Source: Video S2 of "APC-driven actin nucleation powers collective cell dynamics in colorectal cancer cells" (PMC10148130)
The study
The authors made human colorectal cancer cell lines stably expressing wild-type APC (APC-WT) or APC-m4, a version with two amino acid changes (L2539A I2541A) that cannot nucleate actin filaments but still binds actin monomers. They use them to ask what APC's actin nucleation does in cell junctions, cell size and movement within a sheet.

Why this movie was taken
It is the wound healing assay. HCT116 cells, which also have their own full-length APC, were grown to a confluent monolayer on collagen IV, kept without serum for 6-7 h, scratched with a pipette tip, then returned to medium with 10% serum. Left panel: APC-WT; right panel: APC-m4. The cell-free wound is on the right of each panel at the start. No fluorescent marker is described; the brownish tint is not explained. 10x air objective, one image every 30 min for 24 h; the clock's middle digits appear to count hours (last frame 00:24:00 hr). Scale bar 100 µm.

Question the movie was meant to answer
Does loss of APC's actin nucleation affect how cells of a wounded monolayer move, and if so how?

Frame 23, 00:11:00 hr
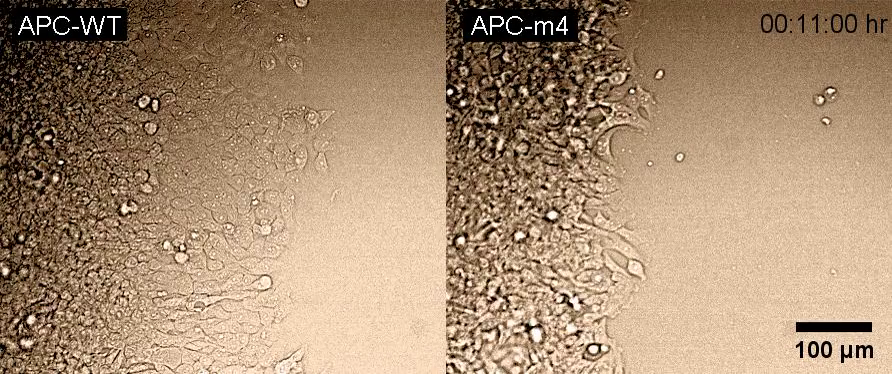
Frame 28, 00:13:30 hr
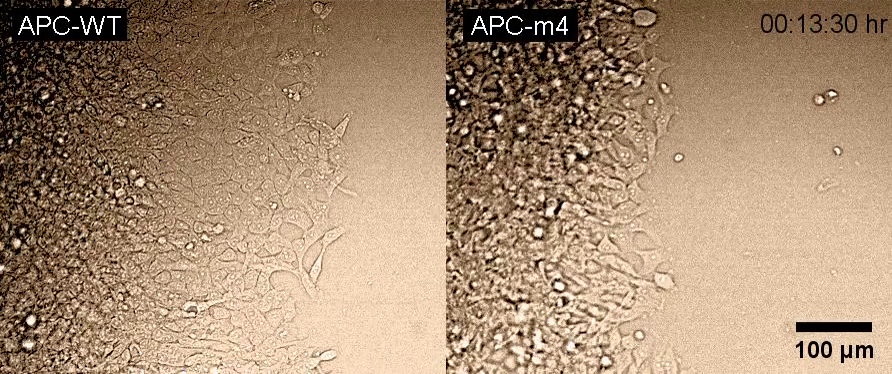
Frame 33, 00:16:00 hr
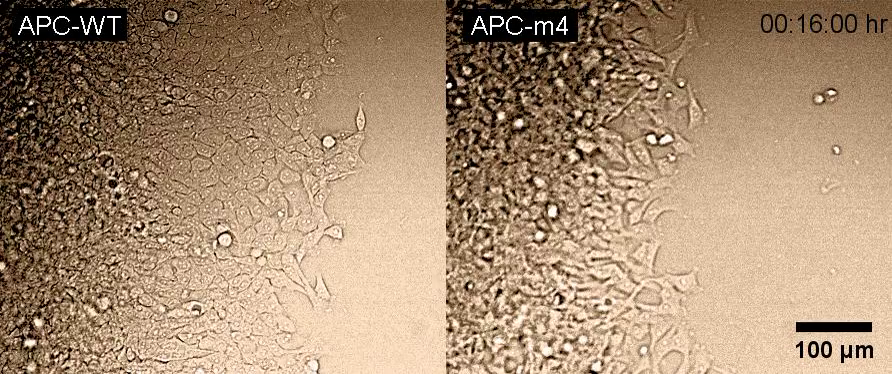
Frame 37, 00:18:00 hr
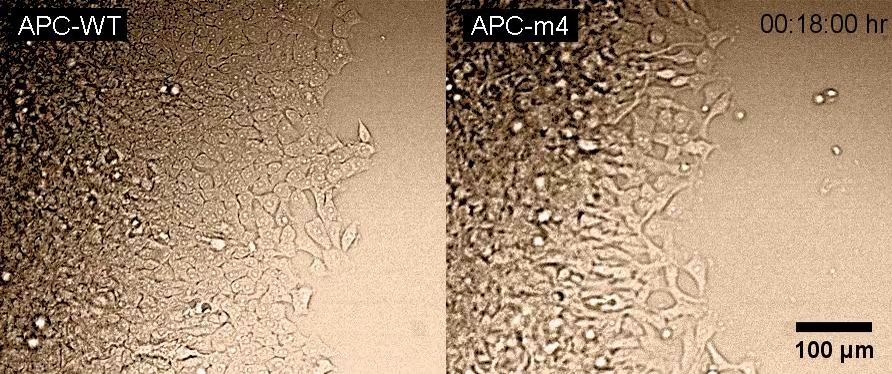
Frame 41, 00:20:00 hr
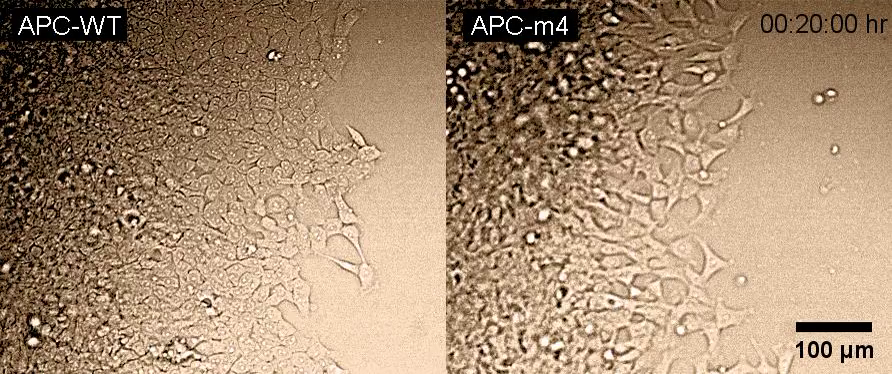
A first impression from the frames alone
The faster APC-WT sheet stalls as its marginal cells return to a compact polygonal pattern, while the slower APC-m4 sheet stays elongated and keeps moving. Seen: WT leads clearly until about 13:00 h, then gains little, and by 20:00-24:00 h small polygonal cells with clear outlines reach almost to its edge. m4 advances at a steadier pace with elongated cells at its margin. Known: epithelial sheets can pass between fluid-like states with elongated cells and jammed states with compact cells. Inference: WT may re-jam as junctions mature and density recovers, while m4 may not. If so, APC nucleation could affect when collective movement stops as well as how it starts. Different wound histories, or WT meeting scratched matrix, could also explain the crossover.

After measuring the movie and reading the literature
Normal-APC sheet stops; mutant has not yet
In one wound movie, the cell sheet carrying normal APC advances quickly and nearly stops after about 14 hours and 290 µm, while the sheet with APC that cannot nucleate actin starts late and keeps moving but never gets past the distance at which the first one stopped, so whether APC decides when a sheet stops cannot be told.

What cannot be tested comes first. There is one field per genotype and no replicate wound movie; the other movie shows single junctions. Cell density, shape index and neighbour exchange could not be measured reliably, and the m4 sheet never travels as far as the point where WT stopped. So the stall is seen, and its cause is not.

The stall itself is solid in this field. The WT front covers about 290 µm in 13.5 h and then gains about 12 µm in 9.5 h. All 13 of 13 strips along the WT edge fall below 5 µm/h; 0 of 13 m4 strips do. Cell flow behind the edge agrees, and stage drift does not explain it. The m4 sheet waits about 4 h, then moves at 11-18 µm/h, nearly catching up without overtaking.

The shape claim holds in part. Near the WT edge, alignment toward the wound rises, mostly in the bottom third, then vanishes as the front slows; m4 stays aligned. That is direction, not compactness. Polygonal cells near the edge are visible late, but texture scale did not shrink steadily, which goes weakly against compaction.

Two comparisons narrow the genotype claim. By time since onset, WT has nearly stopped at 12-15 h (3.3 µm/h) and m4 has not (19 µm/h). By distance, WT was still moving at 240-275 µm (15.5 µm/h), as m4 was (11.2), and m4 has no frames beyond. Followers slow before the WT edge stops, but they slow in m4 as well without its edge stopping, and WT followers pick up a little at the end. A stalled supply from behind is therefore not a full explanation. The m4 wound also starts with holes and a thick edge.

I favour an ordinary deceleration after a spreading burst, with unequal wounds close behind. Weaker m4 junctions, reported for HCT116 in Fig S1E, keep an APC effect on stopping possible but unlikely to be shown by these data. The paper gives whole-track summaries and start and end images; no front time course or stall was found in its four main and two supplementary figures. SW480 wild-type cells have a loose edge at 23 h. Density-linked slowing of proliferating sheets is known; what is left is this one contrast. Replicate 48 h fields with matched wounds and labelled nuclei and junctions would decide it.

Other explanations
(1) Different wound history, field or substrate, about 33%. For: m4 starts with holes, a thick edge and about 4 h of little advance, and has 2-3 times more bright round objects; it never reaches the position where WT stopped. Against: no visible mark at the WT stop, though altered matrix need not show.
(2) APC nucleation makes the sheet re-jam or hold together, so that it stops, as the main cause: about 7%. For: WT loses motion and forward alignment together; HCT116 m4 junctions are more often discontinuous in the paper (Fig S1E). Against: no steady shrinkage of texture scale; m4 not slower to stop when matched by distance; caging not shown (lag-4 correlation 0.35-0.38); one field.
(3) Loss of WT leader cells, about 8%. For: a bottom group separates at about f42-49 and the edge there retreats. Against: 13 of 13 strips slow, including those with no loss.
(4) Drift or mask error, about 2%: three thresholds, patch flow and fixed marks agree.

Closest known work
Nearest opened: PMC5990758 (Tlili 2018, passages): a proliferating epithelial monolayer slows with time and reaches a density where cells are jammed and the front is slow. Same: fast front, then near stop. Differs: density was measured, no APC. LEFT AS NEW: only that a near stop occurs in this APC-WT field and not, within 24 h, in the m4 field.
PMC7404176 (tricellulin and jamming, passages opened): falling motion goes with small polygonal cells and maturing junctions; wound leaders are elongated. Differs: MDCK, junction markers, no APC.
PMC10148130 (source, opened): same wound, no time course.
PMC11053316 (APC-m4 spheroid invasion, passages opened): same mutation, cites the wound defect, no jamming passage returned.
PMC7591531 and PMC4208362 (abstract openings only): elongation at advancing MDCK fronts; motility and proliferation both set a scratch front.
One search on APC with jamming returned no paper joining the two.

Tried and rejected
Watershed area, aspect and shape index: failed the shrink control. Texture length scale: no steady shrinkage, control uneven. Automatic gap detector: missed holes plainly visible in m4 at f33 and f49, so its 0-1.5% gap values are not used, and 'gaps open in m4' rests on eye only. Lag-4 texture memory for caging: dominated by false matches. Cell counts by eye: outlines too ambiguous. Bright-object count: mixes dead, rounded and out-of-focus cells; used only to show unequal starts. Two runs crashed and were replaced. My earlier statement that WT followers come to rest and thereby stop the edge was narrowed after a check.

